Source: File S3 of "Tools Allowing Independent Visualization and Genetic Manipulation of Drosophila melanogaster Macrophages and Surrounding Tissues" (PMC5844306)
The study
The authors build fly lines that label or genetically manipulate plasmatocytes (Drosophila macrophages) without GAL4, and test them in embryos, larvae and adults.

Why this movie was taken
It is part of the description of the nuclear marker line, here in a living heterozygous embryo (one copy of srpHemo-H2A::3xmCherry). The srpHemo promoter drives histone H2A fused to three mCherry copies, to mark plasmatocyte nuclei; before stage 15 crystal cells can also carry the label. There is one panel and one channel, shown in green although the fluorophore is red (presumably a display colour). The methods for movies of this line describe two-photon imaging (1100 nm excitation) of the anterior dorsolateral region at 28.5°C, with a frame every 40 s. The printed clock runs from 0 to 1848 s over 45 frames, about 42 s apart. The exact stage, the orientation and the scale bar length are not given for this file.

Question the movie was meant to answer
What can be seen of the labelled nuclei, and of their positions over time, in a live embryo with one copy of the marker?

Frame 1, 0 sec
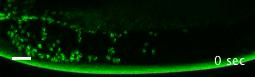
Plasmatocytes are the macrophages of the fly embryo. From other work, they arise in the head mesoderm and disperse along stereotyped routes, squeezing between tissues, engulfing dying cells and depositing matrix. Here the srpHemo promoter drives H2A::3xmCherry, which is incorporated into chromatin, so each nucleus reports roughly where its cell body is, while the protrusions that steer the cell stay unseen. The movie tests whether one copy of the marker is bright enough to follow nuclei in a living embryo; before stage 15, a few labelled cells could be crystal cells.

Dispersal appears already under way. Labelled nuclei crowd at one end, presumably the head, and thin to a few scattered ones further along the body, as expected if cells are spreading from an anterior source. They are not spread evenly: some line the inner border of the dark tissue, next to a hazy interior that is probably yolk, others gather toward the outer surface, and short columns run between these levels. That pattern suggests the cells follow tissue interfaces, perhaps at segmental intervals, but a single frame cannot show direction. The continuous outer rim is probably autofluorescent vitelline membrane, and yolk autofluorescence may add to the inner border, so neither should be counted as plasmatocytes.

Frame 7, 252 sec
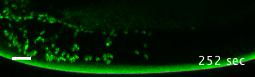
Two motions are now visible: the cells rearrange individually while the tissue carrying them shifts. Along the yolk border, the most advanced nucleus sits still for about 84 s and then moves about two nuclear widths further from the head. It is not alone: nuclei nearer the head also travel rearward along the border, one toward the inner end of the third column and another into the gap beyond it. Deeper in the same region, a pair of nuclei and the neighbouring columns slide together toward the head, roughly keeping their spacing. The outer rim stays put, so this is probably tissue movement inside the envelope, perhaps morphogenesis, rather than stage drift. The border nuclei move against it, which points to active migration.

Near the head, one bright nucleus moves inward from the outer group and joins others in an arch, while the column beside it breaks up. Cells therefore also travel between the inner and outer levels, probably through gaps in the tissue. Some appearances may be nuclei changing depth. The single-copy signal is bright enough to follow isolated nuclei, but crowded ones cannot be tracked reliably.

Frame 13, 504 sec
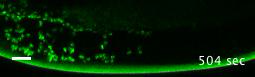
Plasmatocytes near the head now open a new inward route: the arch of nuclei resolves into a single-file column heading from the outer group toward the yolk border. The front nucleus becomes elongated and tapered along this path, creeps until about 420 s, then covers more ground and nearly reaches the border by 504 s, with others lined up behind. That shape and slow-then-faster progress suggest a cell squeezing through a narrow gap, probably between segments, with followers using the same opening. Nuclei entering the focal plane could add to the column.

The next column loses much of its inner part, so these routes seem transient. Further back, the paired nuclei and neighbouring column keep sliding headward, while the outer row spreads along the surface and does not retreat with them; the two levels are therefore not moving as one block.

Along the yolk border, the most advanced nuclei make no net progress, so the steady advance noted earlier did not continue.

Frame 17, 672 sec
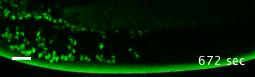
The inward journey near the head now completes for one plasmatocyte. Its nucleus, drawn out at 504 s, is rounder and closer to the yolk border at 546 s, and by 588 s is no longer separate from the border row. It has most likely joined that row, although a depth change could also remove it. The nuclei behind it stay about midway, leaving an empty stretch ahead, so the earlier suggestion that followers use the same opening is not yet supported: passage looks intermittent, perhaps limited by the tissue.

The next column, which had lost its inner part, refills as nuclei extend inward from the outer group by 588–630 s. This route is therefore reused rather than closed.

Further back, the pair's common headward slide ends: the rear nucleus moves closer while the front one barely shifts, suggesting independent migration beyond tissue movement. The isolated leading border nucleus gains almost no ground, but one nucleus leaves the inner end of the third column and travels rearward along the border, more than a nuclear width into the gap behind the leaders, while the columns themselves slide headward. Cells delivered to the border can therefore move on along it.

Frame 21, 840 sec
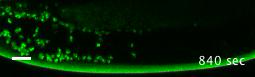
A second inward passage now reaches the yolk border, through the column that had refilled from the outer group. Its nuclei move inward from 714 s, contact the border row by about 756 s, and form a narrow, drawn-out file by 840 s, while the outer half of the route empties. This supports cells travelling as a small train through a confined gap. Nearer the head, the followers remain about midway, so neighbouring routes are probably used independently.

Traffic also runs the other way: close to the head, one nucleus leaves the border row by 714 s, moves outward as an elongated shape until 756 s, then stalls. These spaces may therefore be explored in both directions.

Further back, the pair separates after 756 s as its inner member heads toward the yolk border and the outer one lags, again suggesting individual migration. The outer row does not advance. Along the border, the nucleus that had left the third column slows in the gap, and those at the inner end of the rearmost column slide headward with it. The faint isolated nucleus far ahead, present since the start, barely creeps rearward, so no renewed advance is clear.

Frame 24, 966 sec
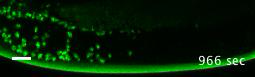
The route that delivered the second train now takes on a fresh one. Its two inner nuclei close on the yolk border, while from 924 s new nuclei extend inward from the outer group, and by 966 s a thin file almost spans the gap. The outer half, empty at 840 s, refilled in about 80 s, so this passage works in pulses, with nuclei probably collecting at its entrance before going through.

Two columns further back also feed the border. In one, an inner nucleus merges with a border cluster by 924 s, while the bright nucleus behind slips outward, then edges back inward. The former pair completes its split: the inner member dims as it nears the border and is probably one of the faint nuclei there, while the outer one stays put.

Near the head, the midway followers loosen and drift slightly outward, so they may not be queued to enter. Neither the outer row's front nor the border leaders gain clear ground: this is mainly redistribution between levels.

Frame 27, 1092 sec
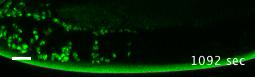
The inward passage shifts one column back. The route that had just taken a fresh train delivers only its front: the inner nucleus merges with the yolk-border row by 1008 s, while those behind stop about midway and slip slightly outward, leaving the inner half empty. This fits the pulsed use noted earlier. In the next column back, scattered plasmatocytes line up by 1008 s, creep inward until 1050 s, and by 1092 s form a file that nearly links the outer group to the border. Cells are probably being drawn into one narrow interface, although depth changes could add to the file.

Further back, a dim nucleus near the border moves outward by 1008 s, then slows short of the lone outer nucleus. If it is the former pair's inner member, their split was not final. The outer nucleus ahead of the file edges further from the head until 1050 s, then stalls.

Near the head, two midway nuclei converge from opposite directions, showing individual movement rather than shared tissue drift. The isolated border leader gains no ground, but the bright border cluster at the inner end of the newly filed column moves about one nuclear width rearward after 1008 s while that column edges headward, so cells are probably setting off along the border from there.

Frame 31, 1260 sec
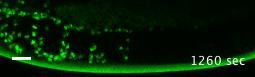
Along the yolk border, plasmatocytes set off rearward as a row. Nuclei from the inner end of the third column string out toward the rearmost column, and the bright trailing one moves about a nuclear width away from the head by 1260 s while the columns drift slightly headward. Cells are therefore migrating along this interface against the tissue, although the isolated nucleus far ahead gains no ground.

Between levels, one passage restarts while another aborts. In the route that had delivered only its front cell, the held nuclei barely move until about 1176 s, then stretch inward, and by 1260 s a narrow file again nearly reaches the border. The next column back had seemed about to deliver, but its inner nucleus slips outward, clearly from about 1176 s, and the inner half empties. Its near-complete file at 1092 s was therefore not a committed passage.

Near the head, the midway nuclei regroup into a curved single file. With the neighbouring column and outer row, they now ring a dark tissue block whose interior stays almost free of nuclei, so cells probably go around it, along interfaces. Further back, the lone outer nucleus speeds up after 1176 s, away from the head and inward, approaching the rearmost column, which suggests active migration. That column's nuclei spread apart, one inward and one outward.

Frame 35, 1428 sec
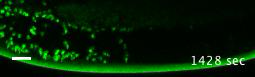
Near the head, the plasmatocytes that had regrouped midway now move inward in earnest. Their nuclei form an evenly spaced file by 1302 s, then close up as its outer end empties. The front nucleus is drawn out and tapered at 1386 s, and at 1428 s nuclei lie just short of the yolk border with a compact cluster behind. This supports followers using one confined opening after all, following a long hold.

The next column's file breaks by 1344 s. Its inner nuclei probably joined the border row, while the rest draw back toward the outer group. At 1428 s an elongated nucleus hangs outward from the border there, perhaps a cell leaving or entering focus. One column back, another nucleus slips outward from the border after 1344 s, again suggesting two-way traffic.

In the rearmost column, the newly arrived nucleus keeps moving inward while its neighbour appears to pass it going outward, which points to individual migration.

Along the border, the row of plasmatocytes beyond the third column keeps travelling rearward. Its trailing nucleus covers about two nuclear widths, opens a gap behind it and closes on the inner end of the rearmost column, while the columns slide headward. The faint nucleus far ahead slips slightly headward instead, so the row is catching up rather than extending the front.

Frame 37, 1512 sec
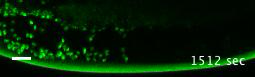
Traffic between the outer group and the yolk border now runs both ways in neighbouring routes. Near the head, the plasmatocytes just short of the border apparently join its row by 1470 s, and the compact cluster behind breaks up. One nucleus creeps inward, a neighbour stays about level, and the rear ones remain midway. The train therefore delivers its front and then loosens, so even a closely packed file does not go through as a unit.

In the next column, the elongated nucleus hanging from the border appears to travel outward, quickly until 1470 s and then more slowly, to form a short file with nuclei already near the outer group. This favours a cell leaving the border, although fading there and entry from another depth could look similar.

In the rearmost column, the two nuclei that seemed to cross keep their opposite courses, one almost at the border and the other nearing the outer cells, which tissue drift cannot explain. On the border itself, the rearward-moving nucleus advances about another nuclear width and draws close to a nucleus at this column's inner end. Along the surface, nuclei fill the gap between two outer groups, but the rear front does not advance.

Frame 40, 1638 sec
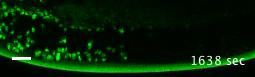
A plasmatocyte completes a journey along the yolk border from one column to the next. The rearward-moving nucleus reaches the inner end of the rearmost column and meets one there, and by 1596 s the two cannot be told apart. Followed back, it probably left the third column's inner end soon after 966 s, so it crossed one column spacing in about eleven minutes. Other border nuclei behind it also move rearward, while the faint isolated leader slips slightly headward.

Cells keep trading places between levels too. Near the head, the front nucleus of the loosened file closes steadily on the border and by 1638 s has apparently joined its row, while the one behind holds until 1596 s and then slips outward. The gap between them more than doubles, which supports cells entering the border singly.

In the next column, the inner nucleus stalls about midway, separates from the cells behind and becomes drawn out toward the head; it may be probing sideways. One column back, a nucleus slips slowly outward, faster after 1554 s, to reach the outer group. In the rearmost column, a dim nucleus just outside the border appears to move outward, quickly and then slowly; it may be the recent arrival turning back, or a cell changing depth.

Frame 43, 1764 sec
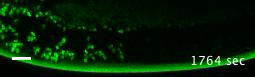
Plasmatocytes regroup within the columns over this interval rather than cross. Near the head, the midway nuclei first hold as a loose file. The front one then slips slightly outward as those behind close in, forming a compact cluster by 1764 s and leaving the outer end of the route empty. This resembles the gathering before the last delivery, but none of these nuclei clearly reaches the yolk border.

In the next column, the inner nucleus loses its headward stretch by 1680 s and stays put, so the sideways probing did not persist; cells behind then form a file linking it to the outer group.

In the rearmost column, the converged border nuclei separate by 1680 s, one edging further from the head, so they had only overlapped. The outward-moving dim nucleus stalls.

After 1680 s the outer row draws headward, opening a gap before the next column, and the rear outer nuclei also slip headward. On the border, nuclei between the third and rearmost columns move the other way, by one to two nuclear widths. Tissue shift or active regrouping could pull the outer level back, but the border cells must be migrating against it.

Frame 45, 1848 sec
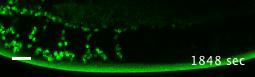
Plasmatocytes turn from regrouping back to inward travel, and several routes form files at once. Near the head, the compact cluster opens into a single file by 1806 s; its front edges inward, without reaching the yolk border, and a nucleus returns to the empty outer end. In the next column the file also lengthens, but its bright inner nucleus slips outward while a dim one just outside the border also seems to move outward, so cells may be entering from both ends.

One column back, the inner nucleus restarts inward after 1806 s, stretched along the route with a bright nucleus behind. In the rearmost column, a nucleus moves inward, faster before 1806 s, and nears the border.

The outer row stops drawing headward, and the border nuclei that had been moving rearward between the last two columns slow almost to a halt. The foremost faint border nucleus gains nothing, though one behind it creeps rearward. Over 31 minutes, one marker copy has shown two kinds of traffic: pulsed exchange between levels through confined, probably segmental gaps, and rearward migration along the yolk border against tissue that slides headward, so that the front stays almost fixed relative to the envelope.

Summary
Plasmatocytes move through the embryo along narrow spaces between tissues. From the start, their nuclei crowd near the presumed head, lining the probable yolk border and gathering under the surface, with columns linking the two. The dark blocks between columns stay almost free of nuclei, so cells probably go around them.

Between levels, traffic comes in pulses. The first cell apparently reached the border near the head by 588 s, and a second route delivered by 756 s. A near-complete file at 1092 s aborted by 1260 s, and another fed the border by 1470 s. Front nuclei usually arrived alone while followers waited or retreated. Outward moves at 714–756 and 1428–1512 s suggest two-way exchange.

Along the yolk border, cells migrate away from the head. One nucleus probably travelled from the third column to the rearmost between 966 and 1596 s, with others ahead and behind. The columns meanwhile slid headward, by about four, six and eight nuclear widths from the second to the rearmost. The front therefore looks almost fixed against the envelope although cells advance through the tissue. Outer nuclei first reached only about the third column, yet by 1512 s lay clearly beyond it.

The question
The movie answers it partly. One marker copy clearly shows separate nuclei against dark tissue throughout 31 minutes (0, 672, 1848 s), and isolated nuclei can be followed between frames, including opposite courses in the rearmost column (1428–1512 s) and the run along the border. Positions show routes, pauses and reversals. Crowded nuclei near the head and border cannot be followed reliably at 42 s intervals, and entry or loss through depth can mimic migration. The marker shows no protrusions or tissue boundaries and cannot separate plasmatocytes from possible crystal cells. The rim and interior haze are probably autofluorescence. Without a matched two-copy embryo, brightness cannot be compared with copy number.

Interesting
First, column spacing shrinks by about a fifth as the columns slide, and the yolk haze drifts headward too, so border cells move against both. The tissue may be shortening, perhaps by germ-band retraction. In other embryos at stage 12, plasmatocytes from the head and tail move toward one another along both sides of the ventral nerve cord [PMC5695906]. If this plane is ventral, the two rows could be those sides and the columns gaps across the cord, but the orientation is not given. I am fairly sure of the movement, unsure of cause and anatomy. A membrane marker imaged alongside would test both.

Second, files deliver front cells, hold, then refill or empty (840–966, 1260–1512 s). Gaps may open intermittently, or contact may drive retreat: plasmatocytes do repel each other on collision during their dispersal under the ventral surface [PMC4398973]. Confidence is moderate, because depth changes could contribute. Volumetric tracking with labelled membranes would help, as would altering tissue tension independently of the plasmatocytes, which this GAL4-free marker permits.

Third, nuclei become drawn out within routes and one rounds up near the border (504–546 s; also 1386 s), as if squeezed. That need not make the nucleus the limit: changing lamin levels in otherwise normal plasmatocytes did not alter how many entered the germ band [PMC8735623]. Whether it matters in these gaps is open. Confidence is low to moderate, given the resolution and possible overlap; faster, sharper imaging with the same lamin changes would test it.

